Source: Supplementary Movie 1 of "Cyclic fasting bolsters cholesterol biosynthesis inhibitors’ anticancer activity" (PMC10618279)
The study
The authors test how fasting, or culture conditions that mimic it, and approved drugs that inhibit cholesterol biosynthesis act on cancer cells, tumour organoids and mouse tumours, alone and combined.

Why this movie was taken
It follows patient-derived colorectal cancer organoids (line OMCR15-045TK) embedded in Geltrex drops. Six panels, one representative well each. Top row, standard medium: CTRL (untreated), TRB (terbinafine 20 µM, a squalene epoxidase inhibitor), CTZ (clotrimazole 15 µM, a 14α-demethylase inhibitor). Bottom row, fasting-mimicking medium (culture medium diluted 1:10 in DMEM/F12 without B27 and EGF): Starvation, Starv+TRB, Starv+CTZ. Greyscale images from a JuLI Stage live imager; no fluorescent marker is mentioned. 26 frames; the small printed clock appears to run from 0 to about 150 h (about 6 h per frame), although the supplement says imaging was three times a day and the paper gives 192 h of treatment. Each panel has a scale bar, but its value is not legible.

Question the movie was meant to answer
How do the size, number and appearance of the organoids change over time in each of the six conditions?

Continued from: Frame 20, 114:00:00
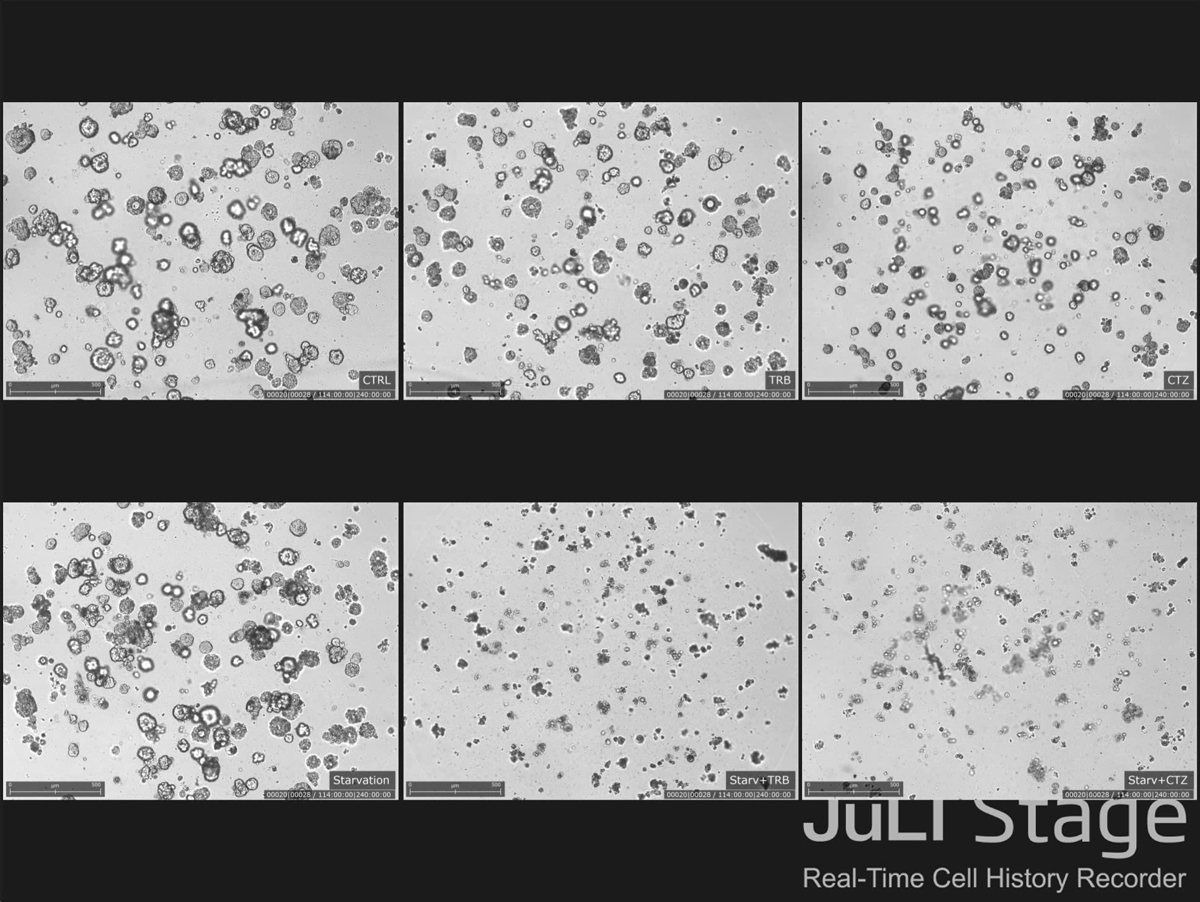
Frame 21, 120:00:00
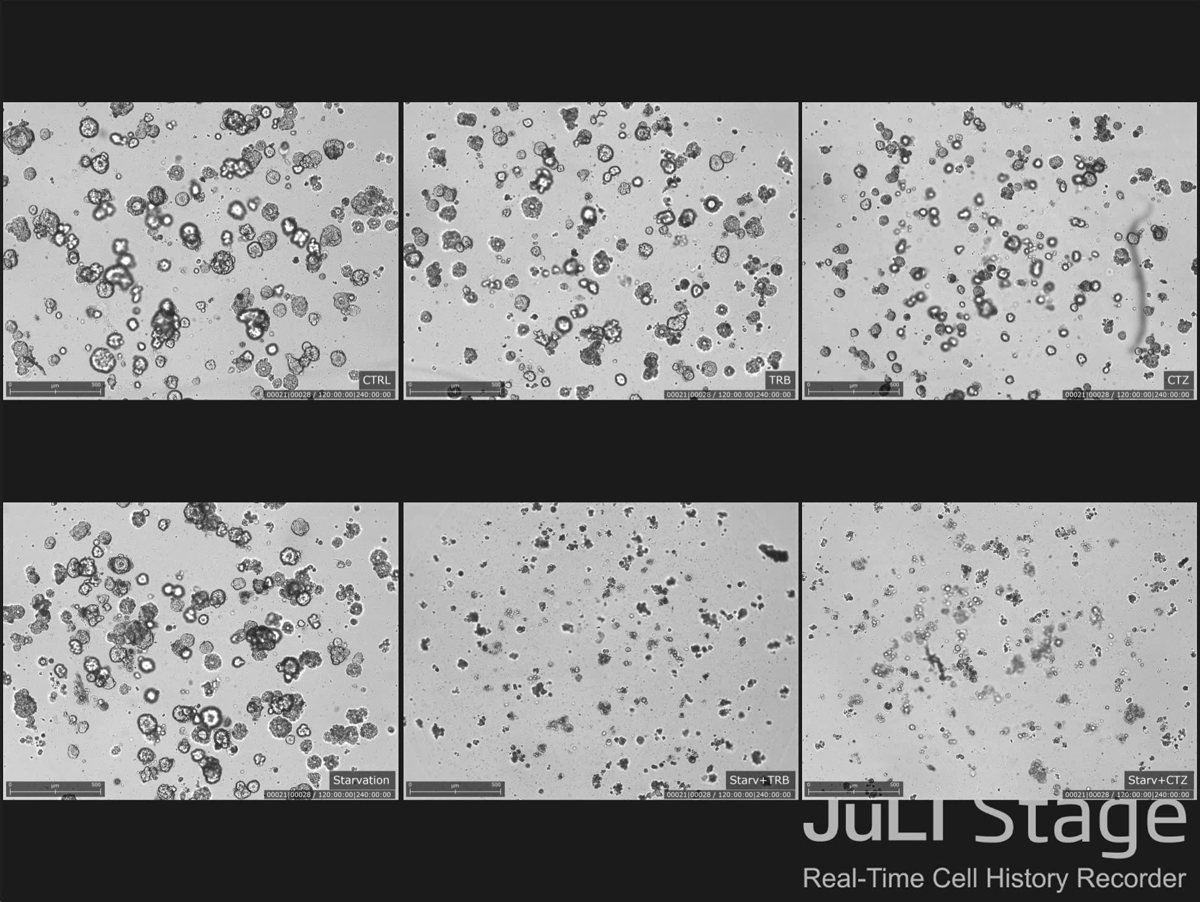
Growth continues too slowly to show clearly in six hours, and none of the six populations changes course. Starvation organoids keep their broad, lobed forms. At the well's right margin two neighbouring starved organoids, separate at the start, are pressed together with their outlines still distinct: contact by growth, not one organoid budding.

The largest single bodies in CTRL and Starvation now measure about 140–160 µm, against roughly 80–100 µm at the start. Among organoids that could still be told apart from their neighbours, the typical one covers about 2.5 times its 6-hour area in CTRL, Starvation and TRB, and about twice in CTZ. If solid, the former is about a fourfold gain in volume, or two doublings in five days; lumen expansion would mean fewer divisions, and leaving out the fastest growers, which touch and merge first, makes this a low estimate.

TRB and CTZ organoids hold their size and outlines; the long strand newly crossing the CTZ well is probably a fibre, not tissue. All wells dim together as at 72 hours, probably another plate handling. Starv+TRB and Starv+CTZ remnants still neither regrow nor disperse, consistent with death or lasting arrest.

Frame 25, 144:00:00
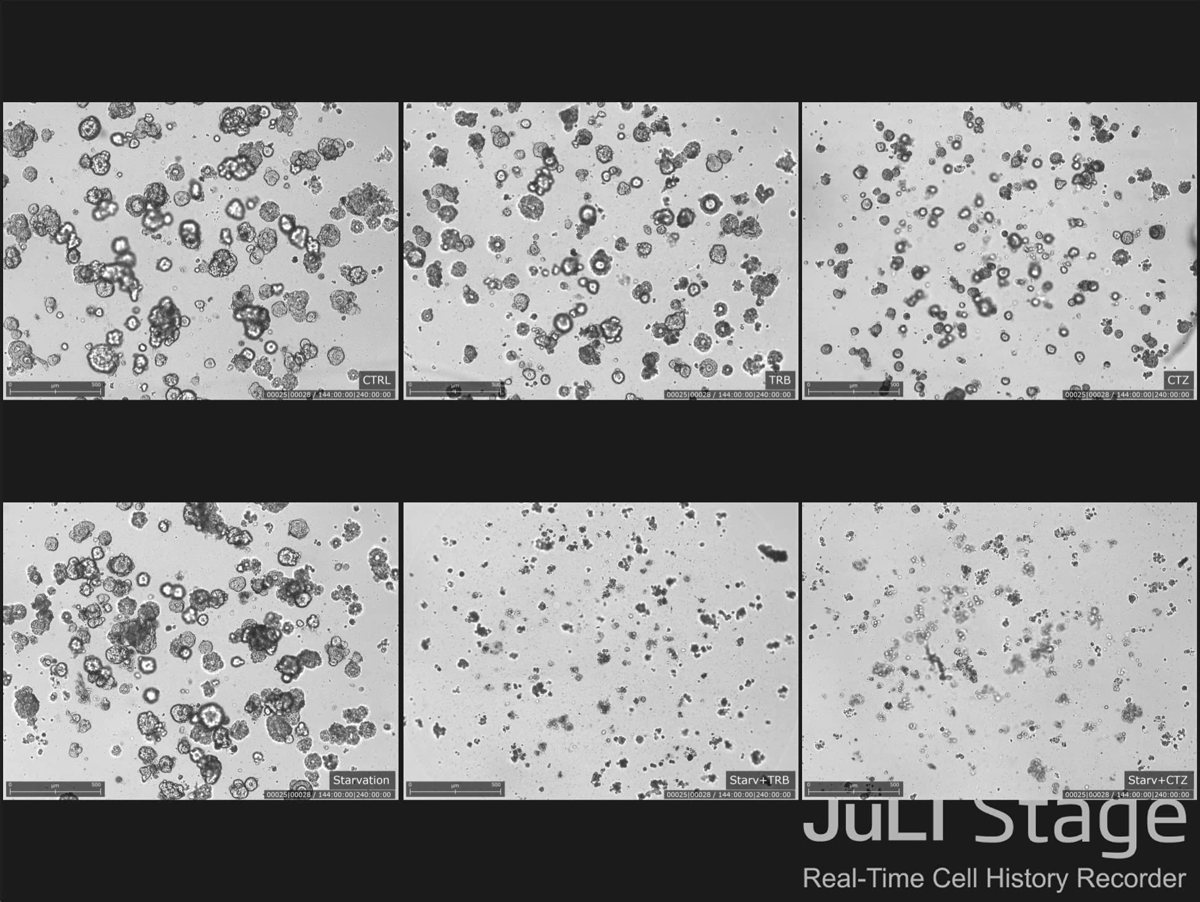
Over this day CTRL, Starvation and TRB organoids all still gain bulk at about the same pace, covering roughly a sixth more area, mostly at existing sites. In CTRL, the grainy body near the lower-left corner and a lobed mass toward the right margin broaden. In Starvation, the crowded central cluster widens and darkens gradually, and neighbours press closer together. The darkening probably reflects more cell layers, although poorly supplied, dying cells inside could add to it. In TRB several bodies become more lobed and one thick-walled cyst widens.

CTZ organoids have stopped gaining area. Fewer than a fifth of the larger ones still show a bright centre, and a thick-ringed cyst toward the upper right, intact until about 138 hours, crumples into a dark clump by 144. Clotrimazole alone therefore now halts growth and breaks up at least some organoids. The strand in this well has moved to the margin while the organoids hold position, so it was debris rather than tissue.

Starv+TRB and Starv+CTZ remnants remain matchable clump for clump. No surviving organoid re-expands, so these fields show no outgrowth of a tolerant subpopulation by six days. That fits extensive death, but drug washout or a viability stain would be needed to exclude lasting arrest.

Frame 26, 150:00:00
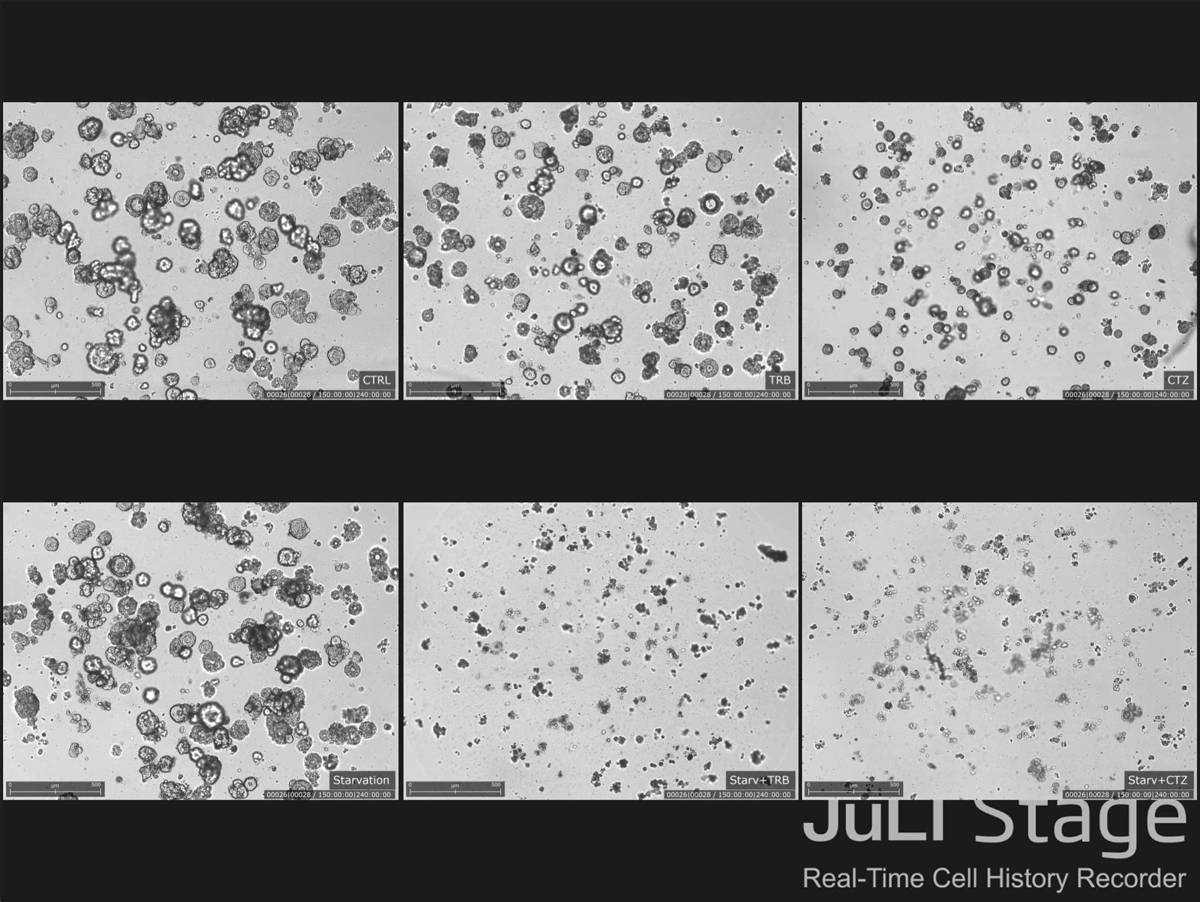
Growth is too slow to show clearly in these last six hours, and no population changes course. The exception is local: in CTRL, a compact grainy organoid right of centre now shows a broader, smooth-rimmed body with a smaller lobe on top. It may be budding or opening a lumen, though rotation in the gel could also reveal the second lobe. CTRL's lower-left cyst now spans roughly 180 µm, having started at about 40 µm, so some organoids far outgrow the typical one.

Since 6 hours the area covered by organoids has risen about fourfold in CTRL, threefold in Starvation, somewhat less in TRB and under twofold in CTZ, whose organoids remain small, mostly dark and no longer growing. Starv+TRB shows no net gain, and the slight spread in Starv+CTZ comes from loosened clumps. The difference lies in size and integrity more than number. Tumour cells here keep growing under starvation or terbinafine alone, stall under clotrimazole, and collapse when starvation is added to either drug, consistent with starved cells depending on sterol synthesis. Cholesterol rescue would test that against shared off-target toxicity; the movie stops before 192 hours.

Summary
Colorectal tumour cells in Geltrex grow as ringed cysts and grainy, lobed masses. Growth needs membrane, hence sterol that cells import or synthesise; terbinafine and clotrimazole block different steps of synthesis. At 0 h all six wells held similar numbers of small, mostly rounded organoids. From 6 to 150 h the area they covered rose about fourfold in CTRL, 3.3-fold in Starvation and 2.7-fold in TRB, the largest bodies reaching roughly 160–180 µm. CTZ gained under twofold, stopped growing by about 120 h, and lost some cysts to dark clumps. Starv+TRB organoids never gained area: they began losing bright centres by 6 h, were mostly compact and knobbly by 30 h, and lost the last distinct larger rings at about 78–96 h. Starv+CTZ organoids barely grew; a few broke up by 12–30 h and many by 54 h. Neither combination regrew. Starved cells probably depend on their own sterol synthesis, so blocking it removes a fallback, but shared off-target toxicity is also possible, and death was not measured.

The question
Size and appearance are answered clearly for these six fields. CTRL and Starvation organoids enlarge into cysts and lobed masses, TRB organoids do so more slowly, and CTZ organoids stall while small and darkening. Starv+TRB organoids become small, dark clumps; Starv+CTZ organoids become pale, grainy fragments. Frames at 6, 54, 96, 120 and 150 h show this. Number is answered only partly: starting densities match and most bodies or remnants persist in place, but counts fall in the growing wells because organoids touch, so number would mislead about survival. Ring loss misleads too, since growing wells also lose rings as masses thicken; ring loss without growth marks the combinations. Viability is not answered. With one well per condition and no frames after 150 h, replication and the 192 h endpoint lie outside the movie.

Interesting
First, Starvation organoids grow nearly as well as CTRL through 150 h, and one cyst that collapsed within 6 h went on to become a large grainy mass. This tumour may need little EGF or B27, or residual or renewed medium may suffice. The growth is measured, the cause a guess. EdU labelling, genotyping and adding back EGF or B27 separately would test it.

Second, the two drugs rank differently with and without starvation. Alone, terbinafine is the milder brake and clotrimazole halts growth; under starvation terbinafine acts earlier, leaving dark compact clumps, and clotrimazole more slowly, leaving pale grainy ones. Squalene itself can be toxic in some tumour cells (PMC6327044), and clotrimazole also inhibits glycolytic enzymes in breast cancer lines (PMC3275602), so sterol loss need not be the whole story. In colorectal lines added cholesterol rescued terbinafine-treated cells fully or partly (PMC10496509). The difference is clear, the mechanism uncertain. Sterol profiling, caspase and membrane-integrity dyes, dose-matching and cholesterol rescue would separate these.

Third, a few larger Starv+TRB organoids kept rings until about 72–84 h, long after neighbours failed. Sterol reserves, cell state or drug access may vary. I am moderately sure, since focus affects rings. Tracking individual organoids with a viability dye and neutral-lipid stain, followed by washout, would test whether reserves predict survival.

